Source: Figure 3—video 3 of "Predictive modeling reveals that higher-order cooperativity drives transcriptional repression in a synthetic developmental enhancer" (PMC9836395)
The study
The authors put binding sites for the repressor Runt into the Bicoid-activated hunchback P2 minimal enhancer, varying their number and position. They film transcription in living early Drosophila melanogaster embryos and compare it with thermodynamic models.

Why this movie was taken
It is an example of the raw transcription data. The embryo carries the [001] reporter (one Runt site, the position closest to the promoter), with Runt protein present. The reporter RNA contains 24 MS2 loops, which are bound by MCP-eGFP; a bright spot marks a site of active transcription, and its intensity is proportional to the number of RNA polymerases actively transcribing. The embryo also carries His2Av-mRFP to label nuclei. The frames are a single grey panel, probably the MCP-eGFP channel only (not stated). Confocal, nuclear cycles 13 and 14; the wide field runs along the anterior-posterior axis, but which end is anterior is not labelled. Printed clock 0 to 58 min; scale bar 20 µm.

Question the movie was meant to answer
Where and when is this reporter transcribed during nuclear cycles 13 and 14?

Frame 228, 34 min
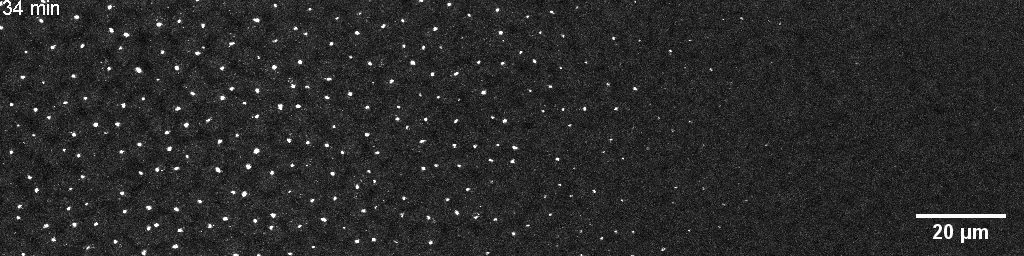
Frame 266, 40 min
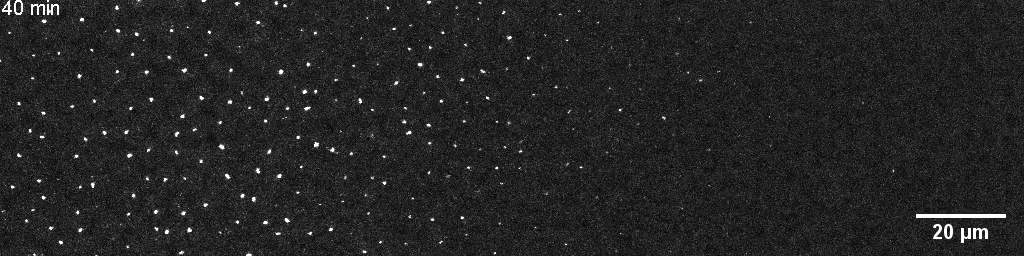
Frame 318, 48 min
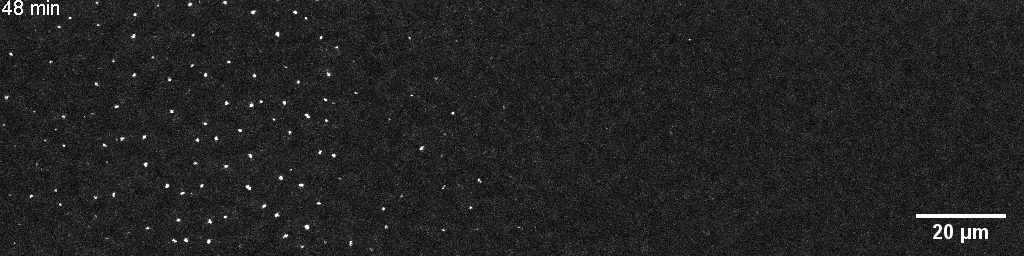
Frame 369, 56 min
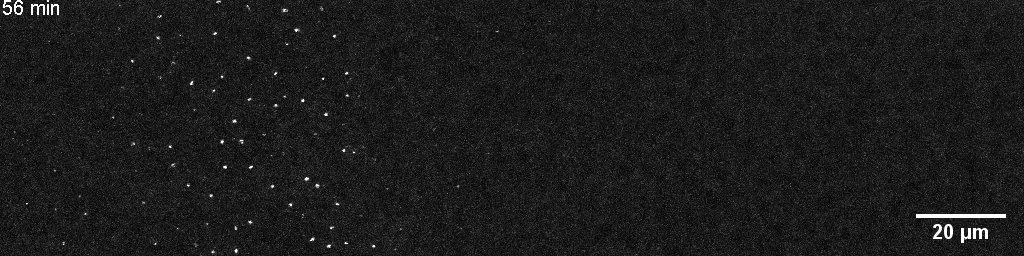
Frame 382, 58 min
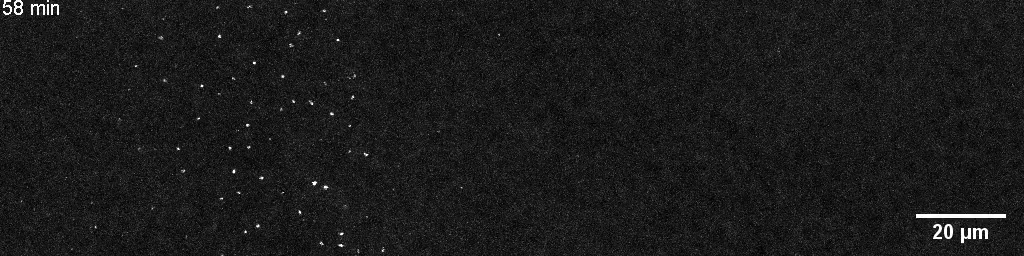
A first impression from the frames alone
The most anterior nuclei go silent while mid-anterior nuclei keep transcribing, turning an anterior domain into a band. Frames: the most anterior loci are smaller than mid-anterior ones by about 48 min and almost gone by 58 min, leaving a weakening band roughly 55 µm wide. Earlier in the cycle these anterior nuclei were strongly active. Established: Bicoid is highest anteriorly, and Torso-dependent loss of Bicoid target expression at the tip is known for hunchback. Inference: a minimal P2 enhancer with one Runt site seems to receive an anterior 'off' input. Runt is a poor candidate because the notes report it lowest there in the study's Runt movie. If real, a model with only Bicoid and Runt as inputs would fail late in cycle 14. Focus or curvature at the field end could exaggerate the loss.

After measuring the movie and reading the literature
Fading head-side gene activity leaves a band
In the one fly embryo filmed, a reporter gene first active across the front part of the view faded sooner at its front end and at its rear than in between, leaving a band of weakly active nuclei about 35 minutes into the last cycle.

First the limits. This is one embryo. The movies that would decide the cause, the same reporter without Runt or without Runt sites, were not supplied, nor were z-planes or the histone channel. The one timing test I could run, rear edge against Runt's first stripe, came out against a simple match.

What is seen: the reporter with one Runt site comes on across the anterior part of the field in nuclear cycle 14, then decays unevenly. Of tracks present before frame 230, 1 of 28 at the left edge lasts to frame 376, against 48 of 90 in the band and 0 of 32 farther back. Because the tissue slides about 10 µm, I repeated the count in tissue coordinates: early bins hold 14-20 spots each, and at the end they read 2, 3, 6, 8, 12, 9, 12, 7, 0 from front to back. The front's signal keeps pace with the band for 20 minutes, then drops to a quarter of it. The first reader's observation holds, though these nuclei are probably not the anterior tip.

Several measurements weaken a regulatory reading. Front spots were dimmer from the start, the left background is lower during the divergence, and half-decay times do not separate front from band; only the later phase does. Spots do not blur and the final background is nearly even, so lateral defocus is unlikely, but loss in depth is untested.

On cause: in one other embryo Bicoid remains highest at the left, and in another Runt is lowest there. So neither level alone predicts the front loss. An extra position-specific input is my preferred reading at about even odds; its identity, Torso included, is untested.

The rear edge is a separate feature. It falls within about 5 µm and begins as a narrow dip near 11-13 min, with a weaker active strip behind. Runt stripe 1 lies in a similar region but appears near 17-20 min and tilts differently, in an unregistered embryo. It is a lead only.

The parts of the paper I opened do not report a band. Its duration plot for this construct is flat along the axis, which partly speaks against a general effect or may hide it; accumulated mRNA is lower at the front in several constructs but not all. Several figures stayed unopened.

Nearest opened work is PMC3639989: endogenous P2 shuts off in early cycle 14 despite Bicoid, position-independently in the plateau. What remains as new is a slower, position-shaped decay in this one reporter embryo.

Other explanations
(a) Imaging geometry at the curved front, or loci leaving the imaged depth: about 25%. For: dimmer front spots and left background early and at frames 305-349; fraction of competent loci in the paper dips at 15-20% EL; tissue moves 10 µm. Against: no lateral blur, front/band ratio stable for 20 min then falling fourfold, end background nearly equal, left nuclei sharp to 57 min in video 1, another embryo. Axial loss was not testable.
(b) Shared decay plus detection threshold and bleaching: about 15%. For: the front starts dimmer and everything decays; half-decay times match. Against: summed intensity itself diverges, not only counts; but sub-threshold spots are not summed, so this is incomplete.
(c) Drift exchanging nuclei: under 5%. Nuclei at 60-140 px stayed in view and fell from 15, 14 to 3, 6 spots.
(d) Torso-dependent loss of Bicoid activity: one candidate for the preferred reading. Known at the pole from general knowledge; the silent zone is, by inference, at roughly 16-25% EL and not the tip. Not tested.
(e) Runt level at the front: under 5%; lowest there, though the paper's profile is lowest and not zero at 20% EL.
(f) Runt stripe 1 setting the rear edge: about 35%. For: stripe 1 at about 385-500 px in video 2, anterior half-height 369-438 px, against a dip at 345-385 px. Against: dip begins about 11-13 min into nc14 and the stripe about 17-20 min; stripe tilts the opposite way and strongly; the embryos are not registered.

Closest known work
Nearest opened: PMC3639989 (keyword passages). Endogenous hb P2 nascent transcription shuts off in early nc14 while Bicoid persists, cause unknown. Same: P2 shut-off despite Bicoid. Different: its Figure S8 legend (figure not viewed) calls the shutdown position-independent in the plateau. Left as new: a slower decay with a position-dependent end phase in one reporter embryo.
Others opened by keyword only: PMC4532966 (hb BAC MS2, quantified in nc13, stripe enhancers later); PMC8975551 (hb-P2 MS2 from 15-20% EL, passages on nc11-13); PMC6588347 (HbP2 in earliest nc14); PMC4368514 (late hb PS4 peak from the stripe enhancer and Kr); PMC9114328 (P1/P2 kinetics); PMC9019726 (optogenetic Bicoid with hb MS2); PMC7738189 (P2 MS2); PMC7665215 (hb_ant reporter); PMC10368423 (Tribolium hb resolves to an anterior band, another species). No such P2 band in the passages seen. Late retraction of Bicoid targets from the pole is general knowledge whose primary papers I could not open, so prior description in closed papers remains possible.

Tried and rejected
First spot detector double-counted saturated spots; replaced. Image-coordinate bins mix nuclei under drift; redone in tissue coordinates. Lateral defocus: no widening. Runt level or Bicoid decline as the sole front-side cause: not supported by videos 1 and 2, each one other embryo and column means, not nuclear values. Timing of the rear dip against Runt stripe 1: came out against a simple match. Half-decay time as evidence for the band: does not separate front from band. Ten searches of open titles and abstracts found no paper on this band.

